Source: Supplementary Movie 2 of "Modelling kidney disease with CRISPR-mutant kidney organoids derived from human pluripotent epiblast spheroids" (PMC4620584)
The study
The authors grow human pluripotent stem cells between two thin layers of dilute Matrigel, then differentiate them in the same dish with a GSK3β inhibitor (CHIR99021) into tubular kidney organoids. With CRISPR/Cas9 they make H9 human embryonic stem cells carrying biallelic truncating mutations in the polycystic kidney disease genes PKD1 or PKD2, and culture them for several weeks beside isogenic unmodified controls.

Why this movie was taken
It is part of the description of the PKD mutant cultures. It shows one structure, which the authors call an epithelial cyst, grown from PKD2 knockout cells, while the culture is subjected to vibration. Single panel, greyscale transmitted light, no fluorescent marker; no control is shown. The caption calls it real time; no clock is printed, and the frame interval, the day of culture and how the vibration was applied are not stated. The paper does not identify the darker lobe beside the rounded body or the cells in the background. Scale bar 200 µm.

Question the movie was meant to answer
What do the structure and its surroundings do when the culture is vibrated?

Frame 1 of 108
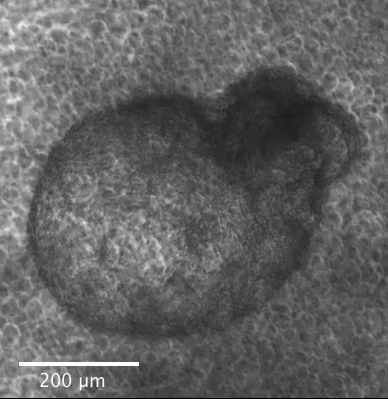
The subject is an epithelial cyst grown from PKD2-knockout human stem cells: probably a sheet of cells sealed around a fluid-filled lumen. PKD2 encodes polycystin-2, a cation channel that works with the PKD1 product in primary cilia and other membranes. In kidney tubules, polycystin function helps keep the tube narrow. In mouse models, losing it lets the epithelium proliferate and secrete chloride and water into the lumen (PMC7455562). Cysts in human PKD organoids can fill the other way, their epithelium facing outward and absorbing glucose and fluid from the medium (PMC9789147). This view cannot show which route filled this one.

Here the rounded body is already about 380 by 480 µm across, far wider than a normal tubule. Its smooth, convex outline suggests a wall held taut by internal fluid. The dark rim and more translucent centre fit a hollow shell, because light crosses more tissue where the wall is seen edge-on, though a single transmitted-light view cannot prove a lumen. The darker lobe joined to one side must be thicker or denser; it could be compact tubular or stromal tissue, or folded wall. Around and beneath lies a carpet of rounded, closely packed cells of unknown identity.

Vibration will test mechanical coupling: whether the cyst is anchored to this layer or sways over it, and whether its wall deforms. This still frame shows only the starting position, and without a control it cannot tie the cyst to the mutation.

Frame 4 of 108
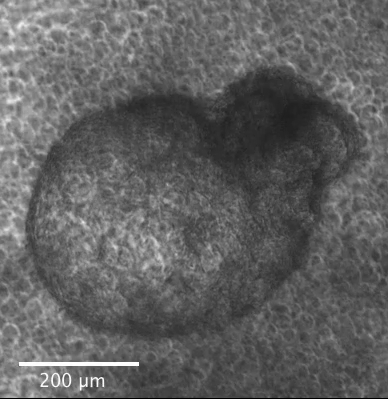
The cyst has begun to shift as one body over the cell layer, a small passive displacement that fits a vibration-driven sway. Its free wall, on the side away from the dark lobe, has moved outward by only about 2 µm, and the wall below the lobe goes the same way by slightly less, while the surrounding rounded cells move by less than half a micrometre. The culture as a whole is therefore not simply sliding under the camera. The lobe's outer edge moves only about 1 µm, which hints that it may be nearer to an attachment point, but so small a displacement cannot establish that.

The outline keeps its rounded form, so there is no clear sign of swelling or collapse. In a real-time recording, growth or fluid secretion would be far too slow to explain this; medium or the dish pushing on a loosely held, probably fluid-filled body is more likely. Whether it springs back will show how it is tethered.

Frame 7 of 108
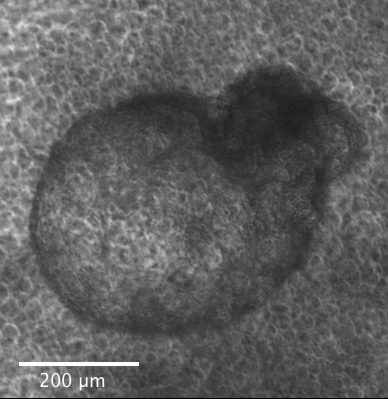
The cyst now swings back the other way: the whole body jumps toward the lobe side and slightly crosswise, toward the lobe's crown. The free wall moves about 6 µm and the lobe's outer edge about 5 µm in much the same direction, which weakens my earlier hint that the lobe is the anchor. The surrounding cells stay in place to within half a micrometre, so the cyst is sliding over a layer that holds firm.

A reversal this abrupt fits a passive body pushed by moving medium, perhaps with elastic recoil from a tether; one return cannot separate the two. The whole field also dims slightly as the cyst jumps, as it might if the medium or dish were disturbed at that moment.

The mottled pattern inside the cyst also softens and rearranges while the surrounding cells stay equally sharp. The cyst therefore probably moves during the exposure, or tilts slightly, shifting its upper and lower walls relative to each other. The rounded outline is essentially kept, with no sign of collapse.

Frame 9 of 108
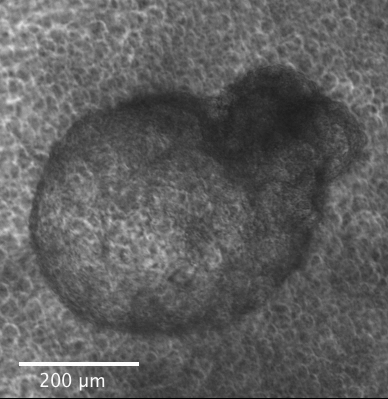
The cyst and the surrounding cells hold exactly their last positions over these two frame steps, and even the fine mottling inside the outline barely changes. That is what a repeated video image would look like, so this stillness cannot be read as the cyst coming to rest. At this size and at such small displacements, drag from the medium probably outweighs inertia, so the cyst would be expected to move only while fluid or a tether pushes it, but these frames do not test that.

The ring-like and angular details inside the outline keep their places. Some may be cells of the underlying layer seen through the translucent body. The unchanged contour gives no sign that the wall is buckling or the probable lumen losing fluid.

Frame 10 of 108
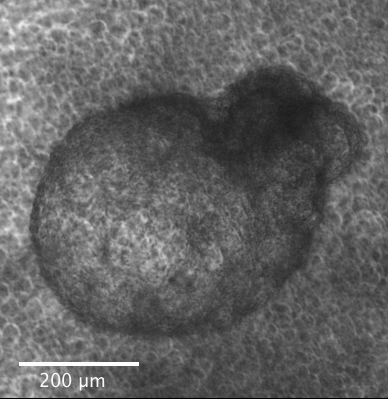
The cyst now slips crosswise, at right angles to its first swings, which shows that its attachment lets it move in more than one direction. The rounded body shifts about 2 to 3 µm toward its lower wall and the lobe about 2 µm the same way, with a very slight turn, undoing most of the crosswise part of the previous swing. Its position along the earlier axis hardly changes, and the surrounding cells move by less than 1 µm.

Along the free wall and the shoulder above it, the rim turns crisper and shows a fine grain, probably the texture of the epithelial sheet. The surrounding cells change little in sharpness, so a change of microscope focus is unlikely. The cyst may have tilted or bobbed so that its wall lies closer to the focal plane, or it may simply blur less because it is moving more slowly.

Several ring-like shapes inside the outline fade or break up. If those rings were underlying cells seen through the body, a small shift of the translucent wall above them would scramble them. The contour stays convex, without visible buckling or loss of fluid.

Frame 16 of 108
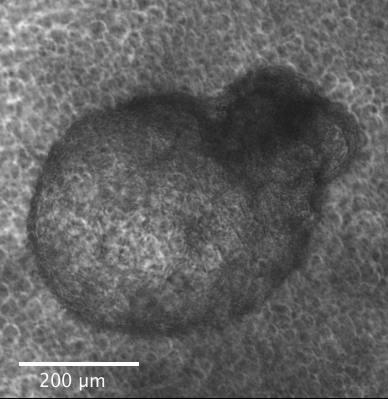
The cyst swings outward again, away from the lobe side, after staying almost still in the only other new view of this interval. The body advances about 3 µm, and the lobe shifts the same way by about 2 µm while the surrounding cells keep their places. Cyst and lobe thus travel together over a layer that stays put, but the lobe moves less, as at frame 4, and the body turns very slightly. This second outward swing supports repeated passive rocking, probably driven by moving medium; elastic recoil from a tether may contribute.

The mottling inside the body rearranges with this step, as expected if the translucent wall shifts over the cells beneath it. The fine texture I read as possible tilting at frame 10 has stayed since then, so that reading is weaker; less motion blur or video processing could explain it. Each view seems to be repeated for three frames, so the pauses and jumps cannot reveal damping or speed. The rounded contour survives, without visible collapse.

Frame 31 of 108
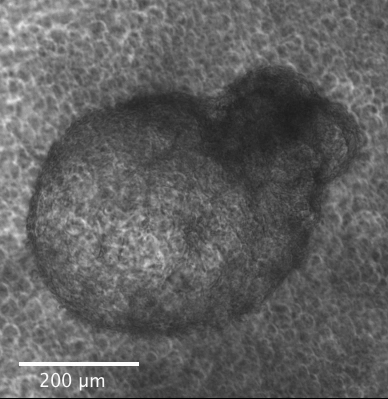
The cyst rocks only faintly through this longer interval. Its body edges out by about 2 µm at frame 22, drifts back by roughly 1 µm over the next two views and out again by about 1 µm at frame 31, the lobe following each time by rather less. Its position is now in the middle of the range covered so far, not at the outward limit. The ring-like and mottled details inside the outline largely persist, so there is no convincing sign of tilting.

The vibration itself is probably weaker here. The surrounding cells, which trembled by up to about 1 µm in the first frames, now shift by less than about 0.2 µm between views, and the flicker of the background light has also calmed. A softly attached body that follows the moving medium would then rock less, as this one does. The quiet therefore says little about how stiff its tether is.

The smooth, rounded contour is unchanged, so the earlier movements left no visible leak or collapse, as expected if the wall and probable lumen remain intact.

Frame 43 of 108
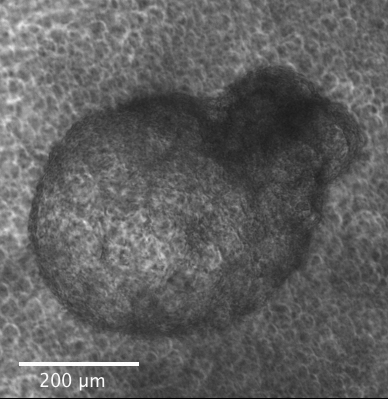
The cyst rocks out and back once, more strongly than in the preceding quiet stretch. It first moves outward by about 2 µm at frame 37, then returns toward the lobe side by about 3 to 4 µm at frame 40 and creeps slightly farther by frame 43. The surrounding cells stay fixed. The lobe's outer edge moves the same way each time but only by about 1 to 1.5 µm, so the structure turns slightly, as if held more closely on the lobe side.

A push from the medium in alternating directions explains this well, though recoil of a soft attachment could help the return. No clear squeezing of the body is visible.

The ring-like details soften as the cyst returns at frame 40 and are crisper again by frame 43, and one prominent ring disappears. Blur during the movement could explain the softening, and a slight roll that changes how the wall overlaps the cells below could explain the lost ring. The rounded contour shows no collapse.

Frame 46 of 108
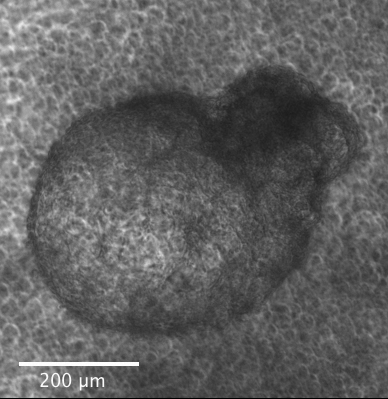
The cyst moves outward again, undoing most of its last return. Its free wall advances about 2 to 3 µm and the flank below the lobe draws in by about 2 µm, while the surrounding cells stay put. The lobe's outer edge moves only about 1 µm, so the body turns slightly, as if it were held more closely on the lobe side, as in the previous swing. A fresh push from the medium probably drives it, helped perhaps by a soft attachment.

Ring-like details reappear near the free wall and the mottling rearranges. A dark streak within the outline travels outward with the body, so it probably belongs to the cyst's own wall and not to the cells beneath. The rounded contour persists, with no visible leak or collapse.

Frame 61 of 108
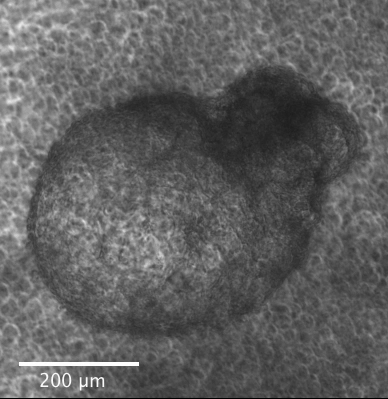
The cyst settles, its rocking fading from steps of about 1 µm at frame 49 to about half a micrometre at frame 61. The small moves alternate in direction, mostly crosswise, and leave it within about 1 µm of where it stood at frame 46. The lobe moves even less, and the surrounding cells shift by no more than about 0.1 µm.

This place lies near the middle of the range it has covered, so it may be where a soft attachment holds the cyst when little pushes it. The calm of the surrounding cells and of the background light suggests that the vibration has almost stopped, which would let the cyst settle without any change in the cyst itself.

The ring-like details and dark streak inside the outline persist, so no new tilt is evident. The rounded contour shows no swelling, buckling or collapse.

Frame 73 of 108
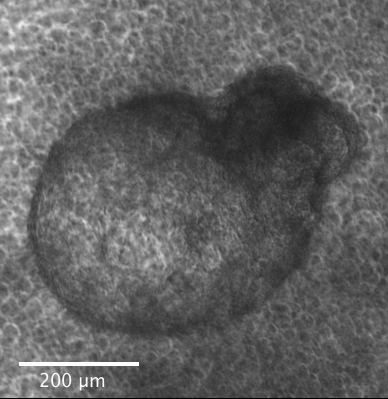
The cyst lies almost motionless until frame 70, then is jogged at frame 73, probably because the vibration resumes. Up to then it moves by no more than about 0.2 µm between views, the steadiest stretch of the movie so far. At frame 73 it shifts about 1 µm relative to the surrounding cells, toward the lobe side and its lower wall, and the lobe moves almost as much.

The cell layer does not stay quite still this time: it jolts by about 0.8 µm, and the background light brightens slightly at the same moment. A disturbance of the dish or medium therefore fits better than anything arising in the cyst.

The grain of the wall and several ring-like details soften, although the surrounding cells remain sharp. The cyst is therefore probably moving during the exposure, more than the layer below it, or its wall is tilting out of focus. The contour stays round, with no visible collapse.

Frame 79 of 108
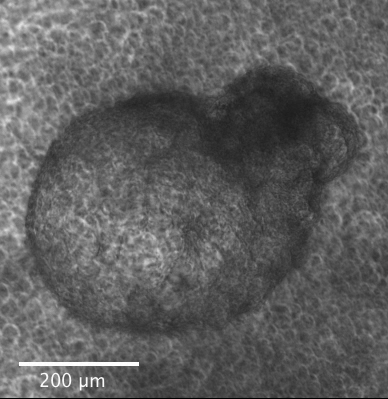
The cyst slips crosswise and then makes a strong outward swing in which the rounded body travels much farther than the lobe. At frame 76 it moves about 1 µm toward its lower wall as the grain of the wall sharpens. At frame 79 it reverses, moving obliquely outward and toward its shoulder: the free wall advances about 4 to 5 µm, the middle of the body nearly 6 µm, and the lobe's outer edge only about 2 to 3 µm. The surrounding cells shift by less than 1 µm.

This difference is what a small turn would give: the structure rotates by about half a degree, as if hinged on the lobe side. The attachment therefore probably lies toward the lobe, though a soft hold that also lets the whole structure slide would be needed.

The dark streak moves with the body, which again places it in the cyst wall. Around it the mottling rearranges, as if the near and far walls shifted relative to each other. A push from the medium is the likeliest drive. The contour shows no collapse.

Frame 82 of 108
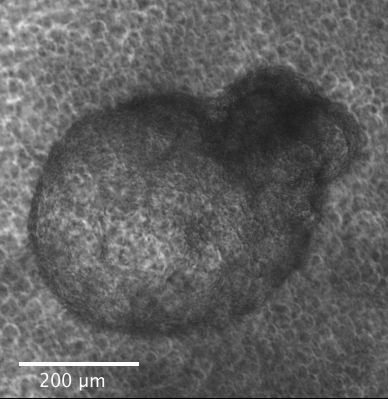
The cyst swings back toward the lobe side and its lower wall, and comes back close to the mid-range place where it lay during the quiet stretch. Its free wall retreats by about 5 µm and the lobe's outer edge moves out by only about 2 µm, while the surrounding cells shift by about half a micrometre. The structure turns back through most of the angle gained in the last swing, again as if hinged on the lobe side.

A return to the same neighbourhood fits a soft attachment that restores the cyst, but an opposite push from the medium would look the same.

The dark streak travels the same way, which supports placing it in the cyst's own wall. A bright, ring-like patch beside it breaks up in the same step, as expected if near and far walls slide past each other in the view during a slight roll. The outline stays round, with no visible buckling or collapse.

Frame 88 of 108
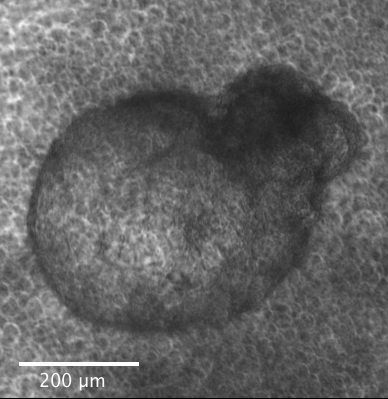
The cyst drifts about 1 µm farther toward the lobe by frame 85, then swings outward again at frame 88, and the rounded body again moves more than the lobe. The free wall advances about 4 µm and the body and shoulder 4 to 5 µm, obliquely outward and toward the shoulder, and the flank below the lobe draws in by about 3 µm. The lobe's outer edge moves only about 1.5 µm. The structure turns by nearly half a degree, as at frame 79, so a hinge-like hold on the lobe side is becoming a repeated feature.

The surrounding cells shift by about 1 µm in the same step and the background light brightens, which suggests a strong disturbance of the dish or medium.

The rim becomes smoother, a dark curved line emerges inside the shoulder, and the mottling rearranges, probably because the cyst moves during the exposure or rolls, bringing different parts of the wall into focus. The dark streak fades but still travels with the body. The persistent convex outline gives no sign of collapse.

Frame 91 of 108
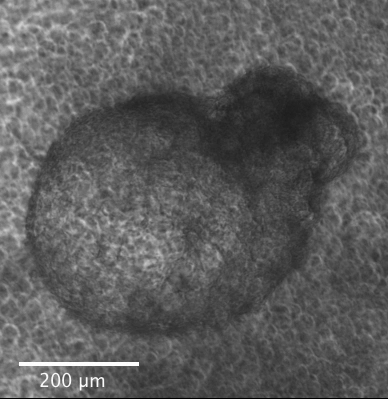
The cyst only partly undoes its last swing relative to the cell layer, while the layer itself takes the largest jolt of the movie so far. The surrounding cells shift by about 2 µm and the background light dims by more than a tenth, so much of the apparent movement of the cyst belongs to the whole field. Allowing for that, the body slips about 1.5 to 2 µm toward its lower wall and slightly outward, and turns back a little. The lobe's crown goes the same way by nearly 3 µm, but its outer edge by only about 1 µm.

The lobe is therefore not being dragged along late after the body. A jolt to the dish or medium is the likeliest cause, and it reaches both the loosely held cyst and, more weakly, the layer beneath.

The dark curved line inside the shoulder is lost among fine grain that appears across the wall, and the mottling rearranges. That fits another part of the epithelial wall tilting into focus, though less motion blur or video processing could also add grain. The contour stays convex, without visible buckling or collapse.

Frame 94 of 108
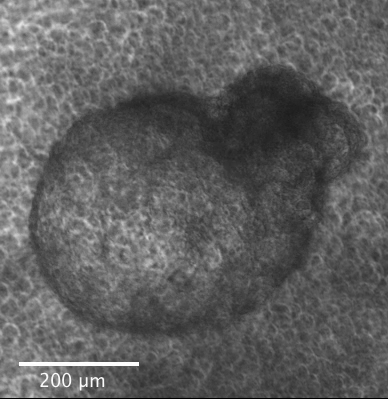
The cyst swings back toward the lobe side, this time with hardly any turn. Its free wall retreats about 4 µm and the lobe's outer edge moves out by about 3 µm, while the surrounding cells settle back by about 1 µm. Body and lobe therefore travel almost as one unit, as they did at frame 7. A hinge on the lobe side does not describe every swing; the attachment must also let the whole structure slide.

Another push from the medium on a softly held body explains this best, although recoil of a soft attachment could help.

The fine grain fades, the rim smooths and ring-like details return, which fits the wall moving during the exposure or tilting to another depth, though video processing could contribute. The contour stays convex, with no visible collapse.

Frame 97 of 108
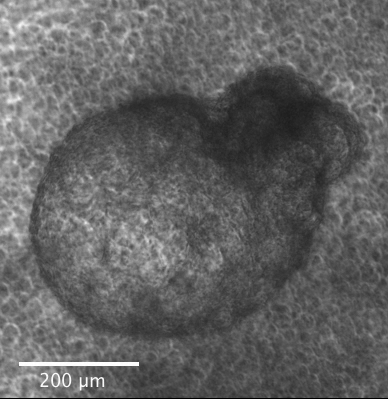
The cyst stops swinging sideways and slips crosswise with a slight turn. In this step the free wall and the lobe's outer edge keep their sideways positions to within about half a micrometre, while the body and shoulder move by 3 to 4 µm toward the lower wall, at right angles to the last swing, and the lobe by 2 to 3 µm. The surrounding cells shift by less than 1 µm, so a soft, loosely guided attachment that permits motion in more than one direction would fit.

At the same step the wall turns finely grained, ring-like details inside the body break up, and the dark streak and curved folds within the lobe stand out more clearly. The near or far wall may therefore have changed depth relative to the focal plane. Similar grain came with crosswise slips at frames 10 and 76, so a roll may accompany movement along this axis, though less motion blur or video processing remains a rival explanation. The convex contour shows no collapse.

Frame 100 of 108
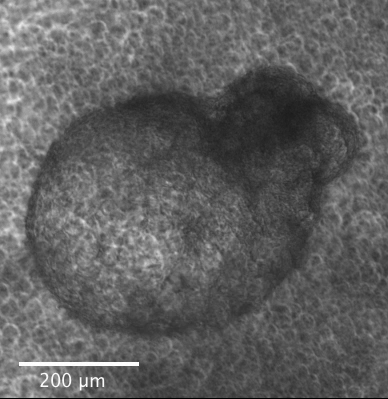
The cyst makes its largest outward swing so far. Its free wall advances about 7 µm, obliquely outward and toward the shoulder, the middle of the body 6 to 7 µm, and the lobe's outer edge draws in by only about 3 to 4 µm, while the surrounding cells shift by less than 1 µm. A strong new push from the medium on a softly held body is the likeliest cause, though recoil of its attachment could help.

The lobe again travels less than the body, as at frames 79, 82 and 88, and the whole structure turns by about half a degree. A rotation over the layer about a centre beyond the lobe, added to a slide, accounts for most of the difference, so no stretching between body and lobe is needed. The attachment is therefore probably on the lobe side.

The dark streak fades but shifts with the free wall, so it again probably belongs to the cyst wall, while the surrounding mottling rearranges, perhaps through some roll. The contour stays convex, with no visible collapse.

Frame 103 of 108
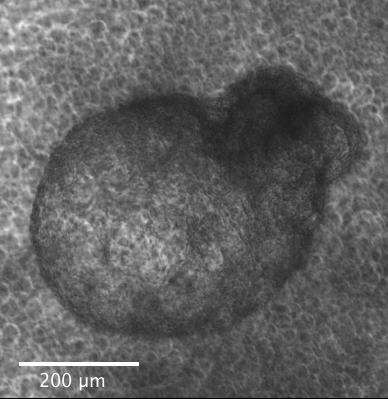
The cyst rocks back toward the lobe side, fully reversing its large outward swing at frame 100. The free wall retreats about 8 µm and the lobe's outer edge moves out by about 4 µm, while the surrounding cells shift by less than 1 µm. The structure also turns back by about half a degree. This near-mirror return shows that the swing did not permanently displace the cyst. A soft attachment that lets it recover would explain that, but an opposite push from the medium would too.

Body and lobe repeat the same unequal travel in both directions, which favours a hinge-like hold on the lobe side over a random slide. Any squeezing or stretching of the outline in this swing is only a few parts in a thousand, so the structure behaves almost as a rigid body; a slight roll could account for what remains.

The dark streak sharpens and moves with the free wall, as expected of a mark in the cyst wall. The wall's fine grain also returns, through tilting, less motion blur or video processing. The contour stays convex, with no visible buckling or collapse.

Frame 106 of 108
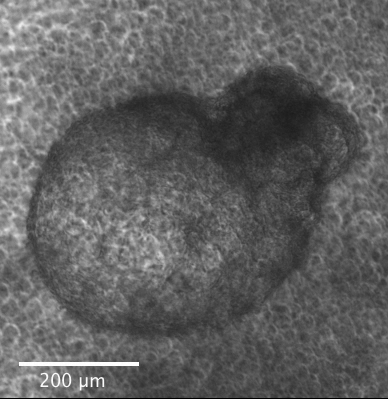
The cyst swings outward again along much the same path as at frame 100, but stops short of that limit. Its free wall advances about 5 µm and the lobe's outer edge draws in by about 3 µm, with another small turn, while the surrounding cells stay put to within half a micrometre. The dark streak fades as it shifts with the free wall. The cyst ends within about 1 µm of the mid-range place where it lay during the quiet stretch between frames 49 and 70.

Throughout the movie every real change has fallen on every third frame, so each view is probably shown three times and the short pauses carry no biological meaning. The long quiet stretch is different: many new views showed the cyst nearly still while the layer and the light were calm too, which points to a lull in the vibration.

Reversible motion over an almost fixed cell layer suggests a soft, limited attachment, with moving medium probably driving it. The convex contour shows no collapse.

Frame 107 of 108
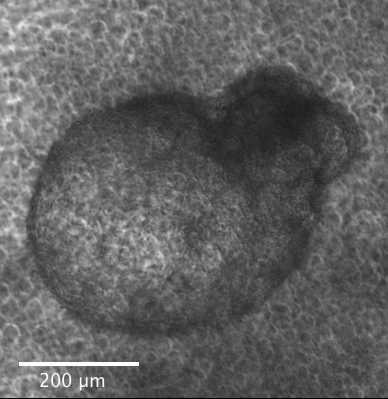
The cyst and its lobe do not visibly move over this single frame step: the free wall, the lobe's outer edge, the folds around its pale patch and the surrounding cells all match the previous frame. Even the fine mottling is essentially unchanged, as expected if this is a repeated video frame, so the stillness says nothing about damping or a resting position.

The cyst therefore remains where its latest swing left it, close to the middle of its range, its convex contour intact. Across the movie, its reversible sway over a cell layer that barely moves supports a loosely attached body, probably fluid-filled, held more closely on the lobe side and pushed by moving medium. That loose attachment may reflect how the cyst has grown out of the layer, but without a control the movie cannot link it to loss of polycystin-2.

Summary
A PKD2-knockout epithelial cyst, probably a cell sheet sealed around fluid, sways passively over a layer of packed cells that barely moves. In mouse models, loss of polycystin function lets tubule epithelium proliferate and secrete into the lumen (PMC7455562); in human PKD organoids, cysts can instead fill by absorption through an outward-facing epithelium (PMC9789147). Here the body is already about 380 by 480 µm at frame 1 and shows no measurable growth. No clock is printed, so times are frame numbers; each view is repeated for three frames, so short pauses and speeds mean nothing. Three phases appear. Up to frame 16 the cyst swings by about 2 to 6 µm. From frame 19 to 70 it moves less, with one 3 to 4 µm return at frame 40, and its rocking fades to 0.2 µm near the middle of its range. From frame 73 swings resume and grow to 5 to 8 µm at the free wall by frames 100 to 106, while the lobe's edge moves only 3 to 4 µm. The cell layer's slight trembling and the background light are also unsteady in the first and last phases and calm between, so the vibration probably slackened and resumed.

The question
The movie answers this partly. The cyst and its lobe rock back and forth by several micrometres, along and across their long axis, while the surrounding cells mostly shift by less than 1 µm (about 2 µm at frame 91). Frames 7 and 16 show early opposite swings; frames 79, 82, 100, 103 and 106 show the clearest reversals. In those later swings the structure also turns by about a third to half a degree, as if held on the lobe side. It is coupled only loosely to the layer, yet returns to nearly the same place, which suggests a soft, limited attachment. No buckling or collapse is visible. The movie does not show the attachment itself, whether recoil or moving medium returns the cyst, or how motion follows the drive. Without a control, loose attachment cannot be tied to PKD2 loss.

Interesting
First, the rounded body regularly travels farther than the lobe, most clearly at frames 79, 88, 100 and 103. Rotation about a centre beyond the lobe explains most of this, so a hold on the lobe side is likely, though frames 7 and 94 show nearly pure sliding. Cutting candidate links on that side with a laser would test it.

Second, the outline hardly deforms: in the largest swings in-plane strain is at most a few parts in a thousand. Internal pressure could hold the wall taut, but such small forces might not dent even a slack wall, so my confidence is low to moderate. Measuring luminal pressure, or puncturing the cyst and repeating the vibration, would test this.

Third, the cyst settles near mid-range when the culture is calm and comes back close to that place at the end. A soft tether is fairly likely; it could be a stalk of the parent tubule or strands of matrix. Confocal stacks stained for tubule markers, laminin and collagen IV would locate it. PKD1-null kidney cells attach poorly in other work (PMC13508657), so size-matched structures from isogenic controls should be vibrated to see whether PKD2 loss also weakens adhesion.

